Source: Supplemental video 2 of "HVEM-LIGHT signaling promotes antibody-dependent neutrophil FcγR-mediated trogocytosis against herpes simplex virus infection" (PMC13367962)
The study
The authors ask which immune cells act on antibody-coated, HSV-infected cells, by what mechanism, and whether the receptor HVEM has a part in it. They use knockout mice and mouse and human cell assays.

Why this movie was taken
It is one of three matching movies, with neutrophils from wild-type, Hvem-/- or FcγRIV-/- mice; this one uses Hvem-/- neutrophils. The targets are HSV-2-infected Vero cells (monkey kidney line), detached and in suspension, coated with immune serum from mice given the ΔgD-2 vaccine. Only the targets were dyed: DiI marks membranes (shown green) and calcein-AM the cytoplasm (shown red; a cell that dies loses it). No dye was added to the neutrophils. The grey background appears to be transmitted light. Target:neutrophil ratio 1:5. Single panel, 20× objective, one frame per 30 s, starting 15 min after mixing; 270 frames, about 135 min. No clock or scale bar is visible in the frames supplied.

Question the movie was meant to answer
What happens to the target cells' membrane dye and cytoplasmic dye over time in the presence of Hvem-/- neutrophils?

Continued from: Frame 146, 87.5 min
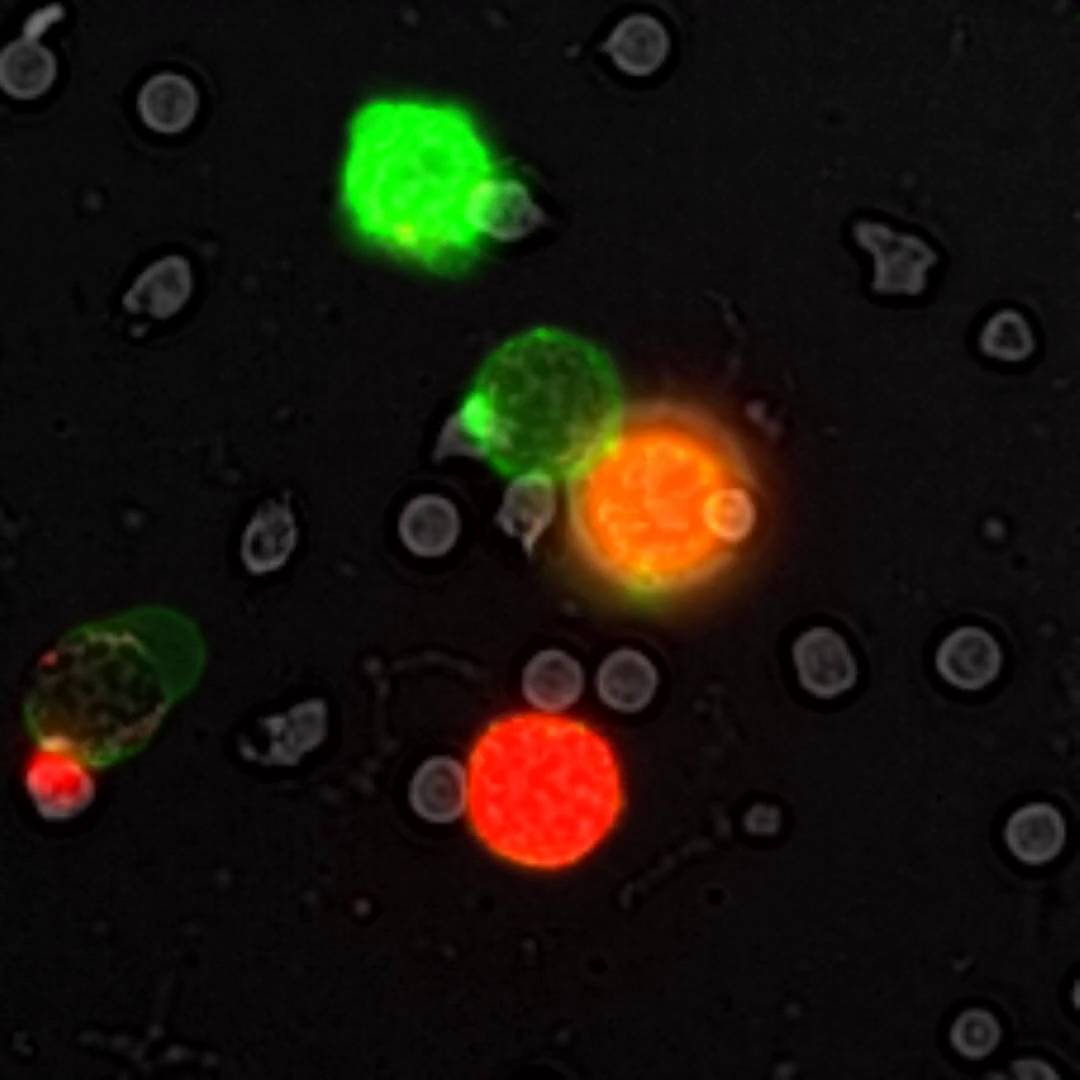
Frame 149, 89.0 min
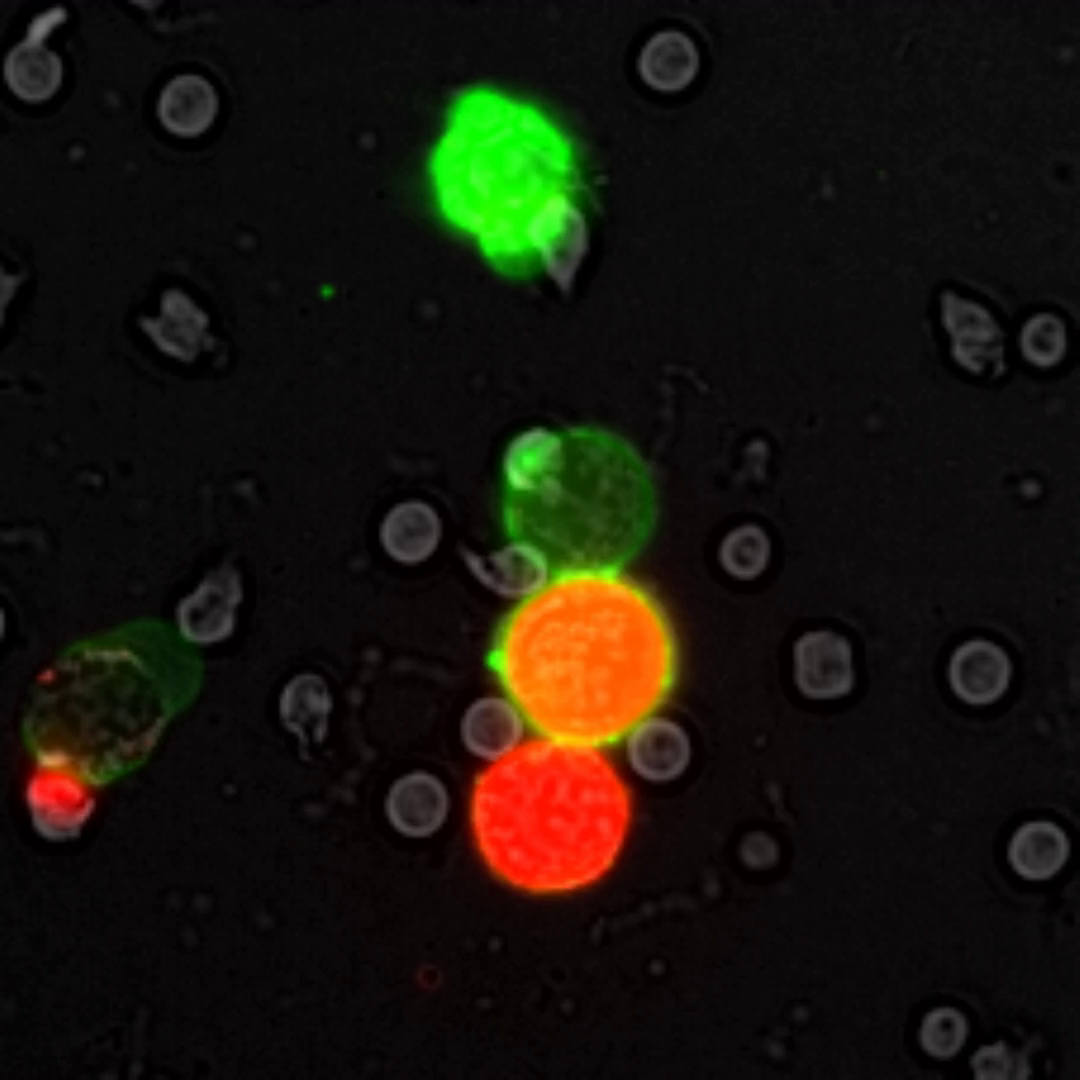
The weakly filled target now gives the best candidate so far for membrane uptake by a neutrophil lacking HVEM. As the target turns, a small cell, probably the neutrophil beside its DiI-rich patch at 87.5 min, comes to lie over its face from 88 min, with concentrated DiI inside the small cell's outline through 89 min. Trogocytosis would look like this, but so would the target's own patch showing through. The target stays round with its DiI rim and has little or no calcein left, the end of a leak that began long before this contact. The tailed neutrophil still grips it beside the double-labelled neighbour.

The double-labelled target moves into contact with the calcein-only one, and both keep their calcein. Its rim sharpens again, supporting defocus rather than membrane damage at 87.5 min. It leaves behind the round cell lying over it and pushes two others aside, so those contacts were passive.

The neutrophil on the DiI-rich mass holds on as it turns, while another reaches the misshapen target's bleb at 89 min without rupturing it.

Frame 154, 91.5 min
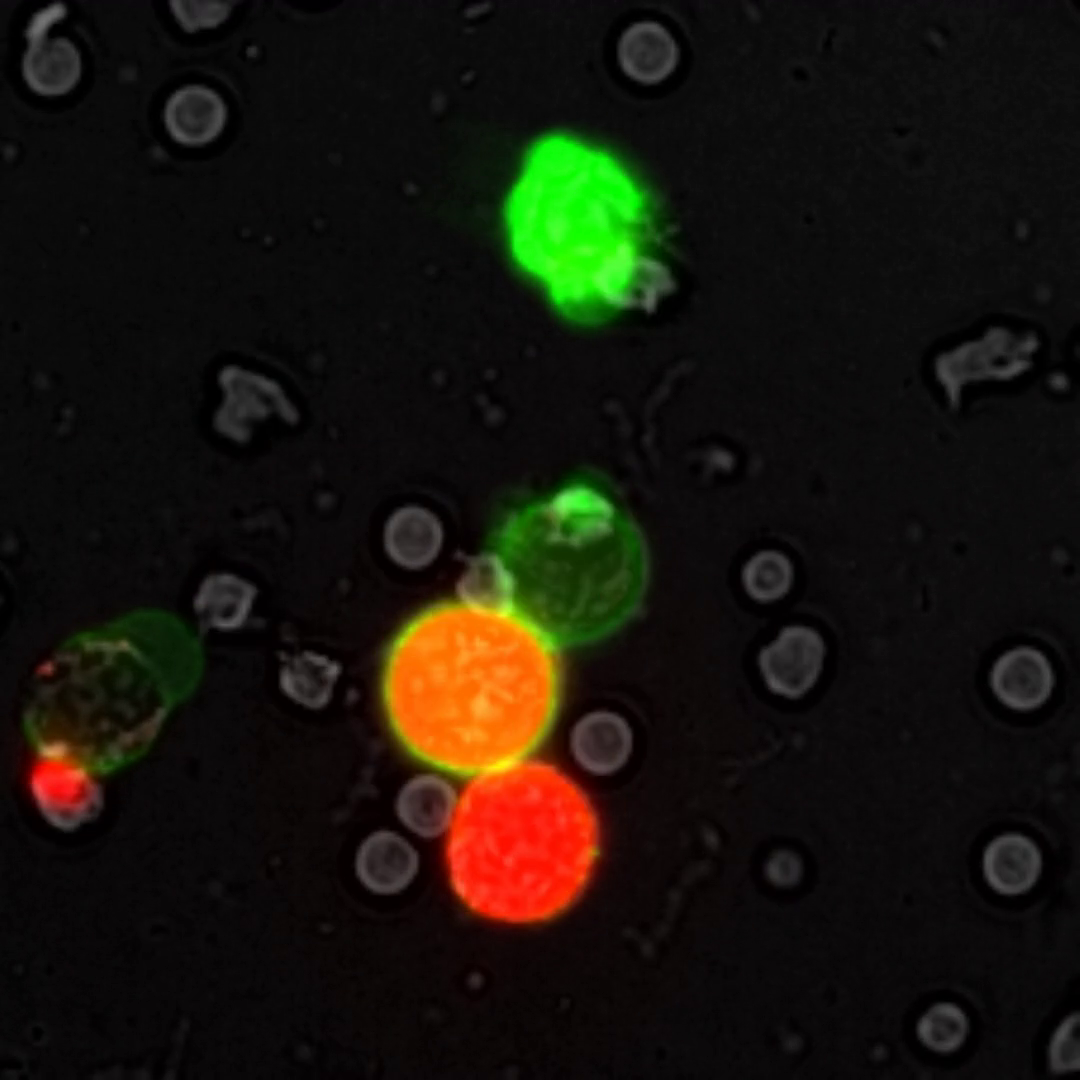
The best candidate for membrane uptake weakens. The small cell on the weakly filled target rides to the target's margin as the target turns, and at 90 min, where it projects past the rim, it looks mostly undyed, with DiI concentrated toward its base. By 91.5 min the DiI patch and the small cell's outline are partly offset. My suggestion of trogocytosis at 88 to 89 min is therefore less likely than the target's own patch showing through, though slight uptake remains possible.

The tailed neutrophil keeps its grip while the double-labelled target slides around its neighbour. It draws in its tail and rounds up in the crevice between them, perhaps relaxing from a stretched, crawling shape; its faint tint there is probably glare. Both bright targets keep their calcein, so sustained contact by a neutrophil lacking HVEM still causes no visible breach.

Neutrophils also keep remodelling against the DiI-rich mass and beside the misshapen target's bleb, without obvious DiI uptake or bleb rupture.

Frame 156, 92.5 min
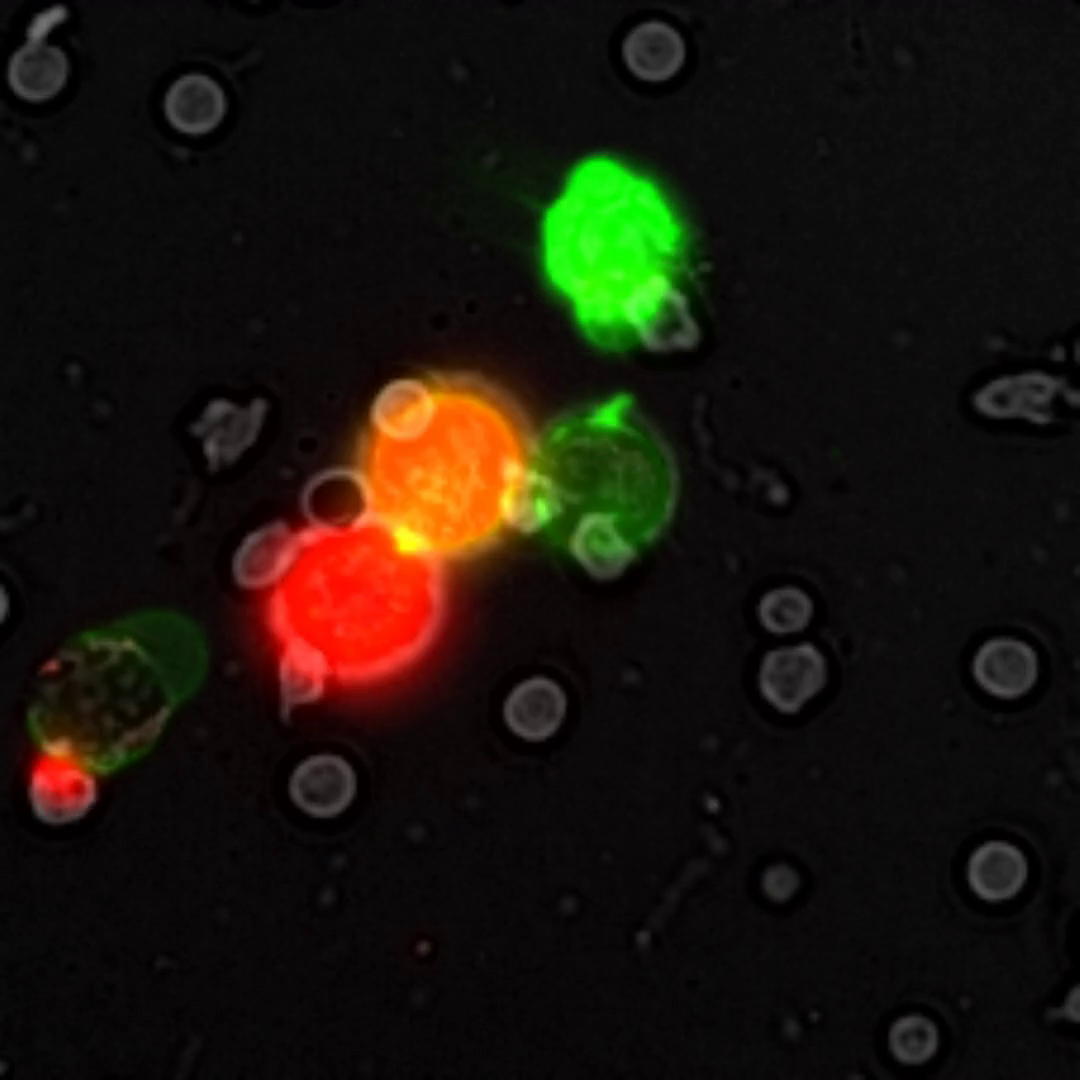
Two neutrophils lacking HVEM stay with the weakly filled target as it turns, and this renews the case for slight membrane uptake. At 92 min both lie over its face with concentrated DiI inside their outlines. By 92.5 min a DiI-rich spike projects from the target's far margin with no neutrophil over it, while one neutrophil in the crevice still contains DiI brighter than the adjoining target surface and the other, near the opposite margin, has a weaker signal. The target's patch therefore cannot explain all the signal, though smaller patches beneath the cells could. Their identities are uncertain through the turn.

The linked bright targets swing past nearby neutrophils. By 92.5 min the calcein-only target has two small cells at its edge, one drawn out and one tailed, probably the ruffled neutrophils it moved into, so passive collision may have begun those contacts. Both targets retain calcein; their blurred margins fit lifting out of focus, as does the neighbouring round cell's suddenly dark centre, rather than leakage.

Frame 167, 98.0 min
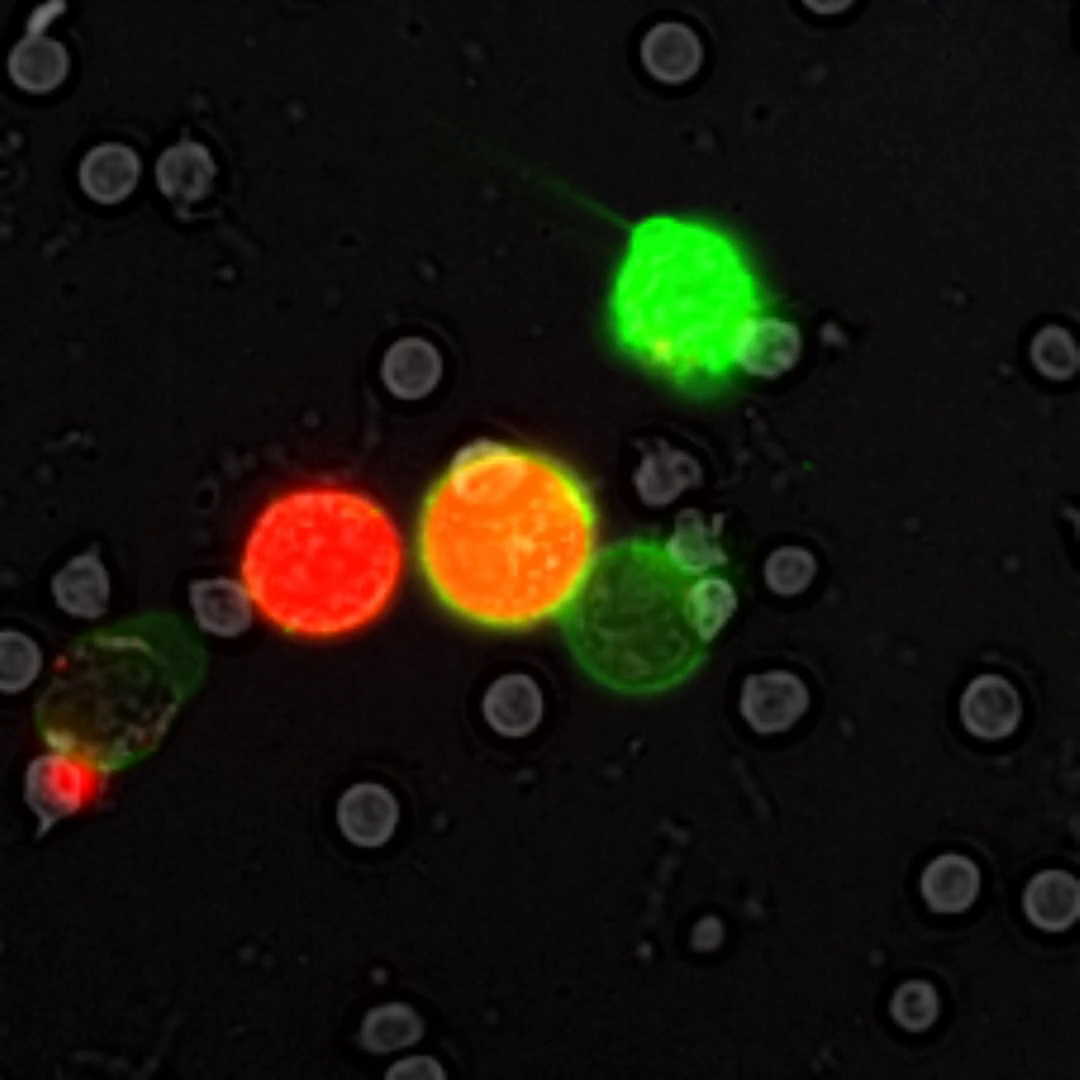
Two neutrophils lacking HVEM keep a firm hold on the weakly filled target, drawn out from its margin at 94.5 min and still remodelling there at 98. DiI persists near both, strongest by the upper one from 95 to 97 min, so slight trogocytosis remains possible. The earlier DiI-rich spike may have turned beneath them, however, and their projecting parts look mostly undyed. The target keeps its round DiI rim without visible rupture.

A third neutrophil appears between this target and the double-labelled one at 96 min and has left, ruffled and undyed, by 98. The two bright targets separate by 97 min with calcein intact, so they were only loosely stuck. The dark-centred cell deforms and stays on the double-labelled target, making a neutrophil likelier than a passive round cell.

The DiI-rich mass trails a thin DiI-labelled strand, probably a membrane tether. On the misshapen target, the small cell now has a pointed tail, as an active neutrophil would. The larger calcein-bright fragment overlaps it at this angle, so its own calcein spot, seen when the two stood apart, cannot be judged here.

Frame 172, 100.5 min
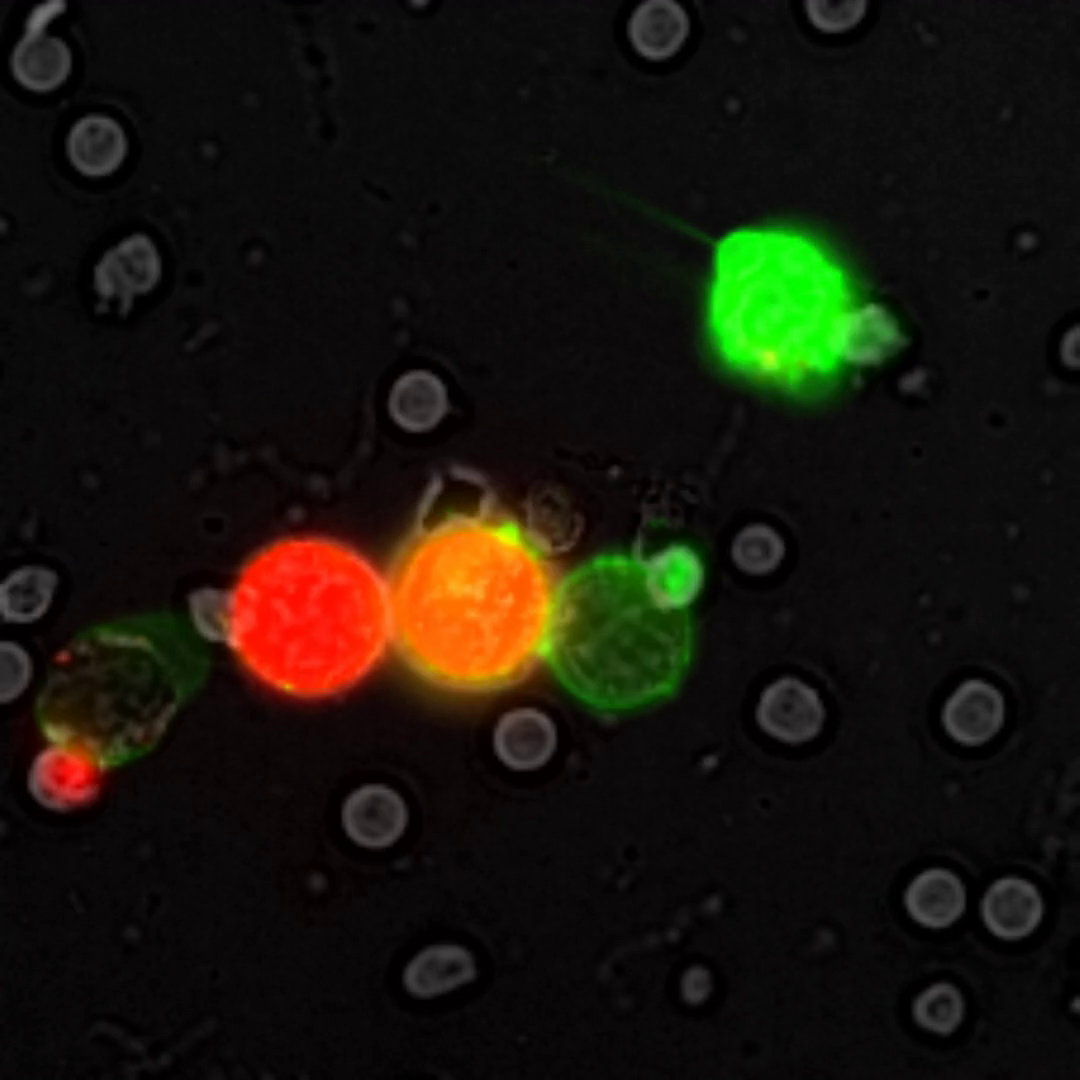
A neutrophil lacking HVEM now gives the strongest evidence so far for taking up target membrane. On the weakly filled target, the small cell, probably the lower of the two attached neutrophils, rounds up from 99 min as DiI brightens within its outline. By 100.5 min DiI fills most of it, including the part beyond the target's rim, and outshines the target surface. That favours trogocytosis more than the mostly undyed projections at 98 min did, although a DiI-rich target protrusion beneath it or a focus shift could contribute. The target stays round.

The ruffled neutrophil extends a process toward the double-labelled target at 98.5 min and presses into the crevice by 100. At 100.5 that target shifts abruptly and blurs, with a bright DiI spot near the neutrophil, possibly its rim patch turned or pulled outward. It and the calcein-only target keep their calcein, so contact still causes no visible lysis.

On the misshapen target, the attached cell withdraws its tail, and the calcein-bright body again overlaps it, leaving engulfment unresolved.

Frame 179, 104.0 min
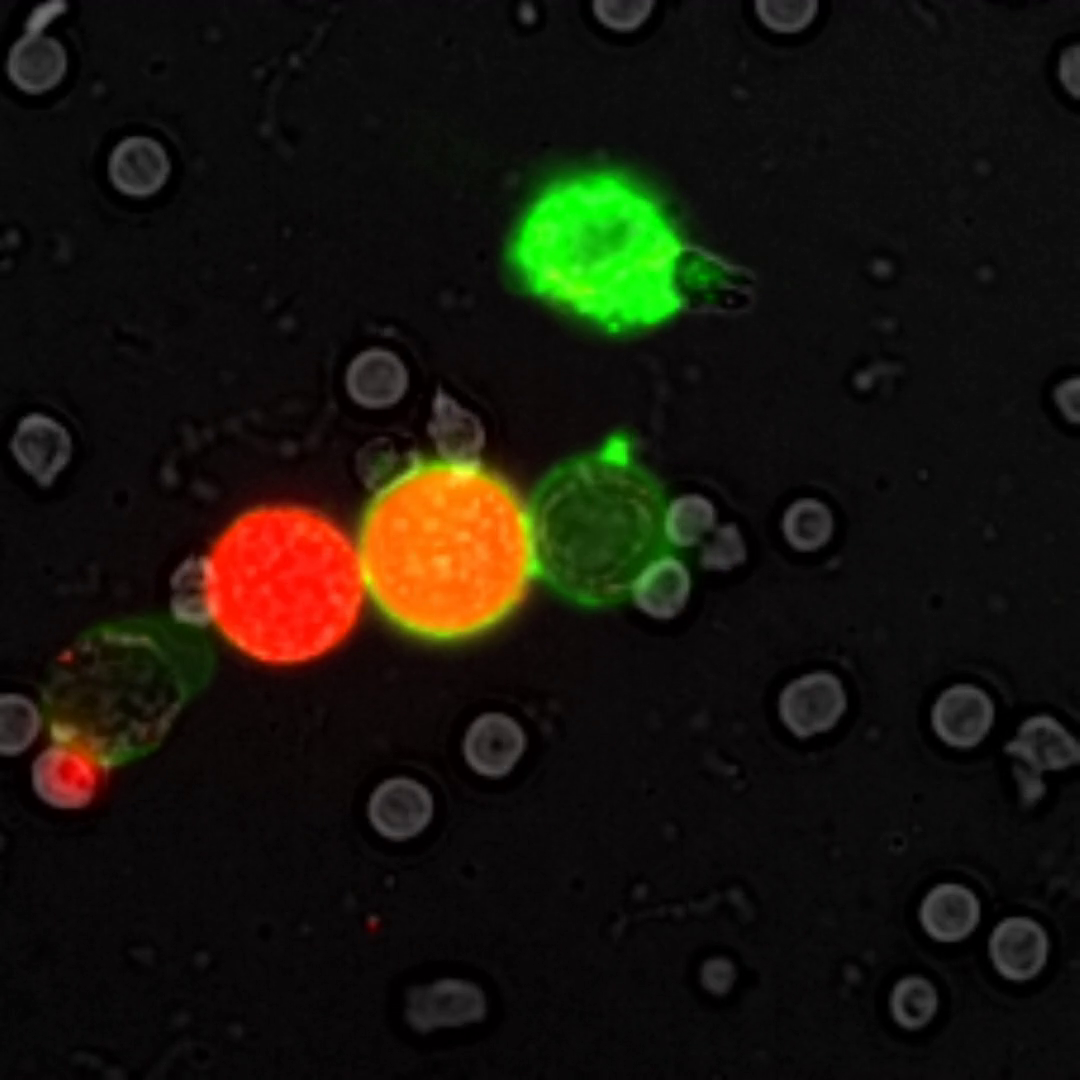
The strongest case for membrane uptake now largely falls away. As the weakly filled target turns, the DiI that filled a neutrophil at 100.5 min spreads over two overlapping neutrophils by 102. At 103 it separates from them as a target protrusion, which stands free and bright by 103.5. Both neutrophils stay attached at the margin, mostly undyed, so I was seeing mainly that protrusion. The lower one keeps a faint tint, leaving slight trogocytosis possible, and the target keeps its rounded DiI rim.

The DiI-rich mass creeps away from its tether until about 102 min, then by 103.5 jumps back in the tether's direction, and the strand is no longer seen. An anchored membrane tether may have recoiled when the attached neutrophil lost its footing; that neutrophil ends drawn out behind, with only weak DiI after a brief bright spot.

Neutrophils still press on the double-labelled target, whose calcein and sharp rim persist.

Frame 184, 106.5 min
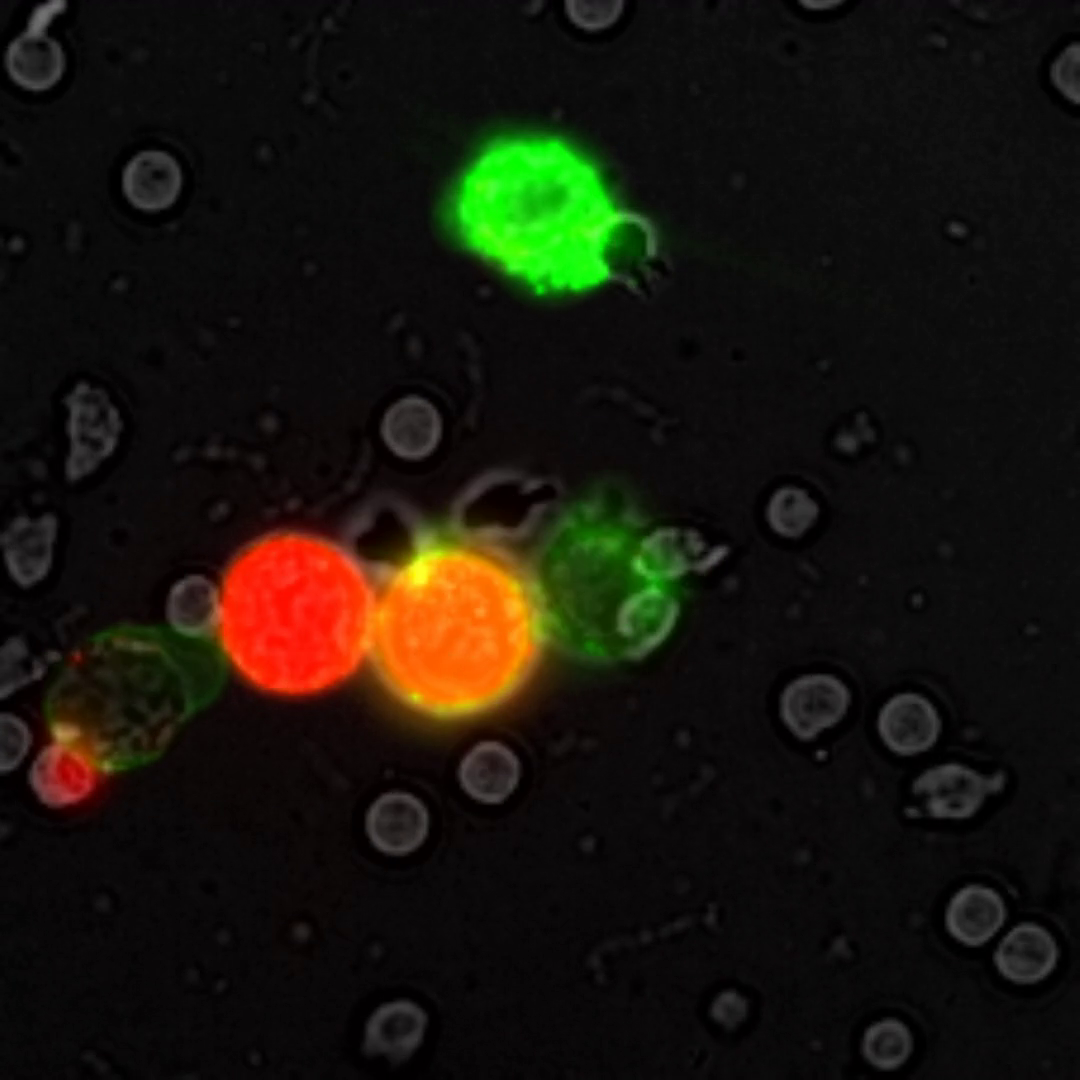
Two neutrophils lacking HVEM hold on to the double-labelled target as it jerks away between 104.5 and 105 min and again by 106.5, remodelling at its margin without breaching it. Between their contacts a DiI-rich knob appears at 105 to 106 min, then lies over the target's edge by 106.5. They may be drawing out a membrane protrusion, but the rim's existing patch turning into view fits equally well, and neither neutrophil visibly carries DiI away. Their hollow, dark centres probably mean they have lifted out of focus, although swelling is possible. Calcein persists in this target and its calcein-only neighbour.

The weakly filled target tilts until its two neutrophils lie over its face by 106.5 min. DiI within their outlines again overlaps target membrane, so it does not strengthen the case for trogocytosis.

The DiI-rich mass keeps creeping in the direction of its earlier recoil, now with a faint strand on its neutrophil's side. That neutrophil shortens and rounds but stays attached, so the mass may still be pulling against an adhesion there.

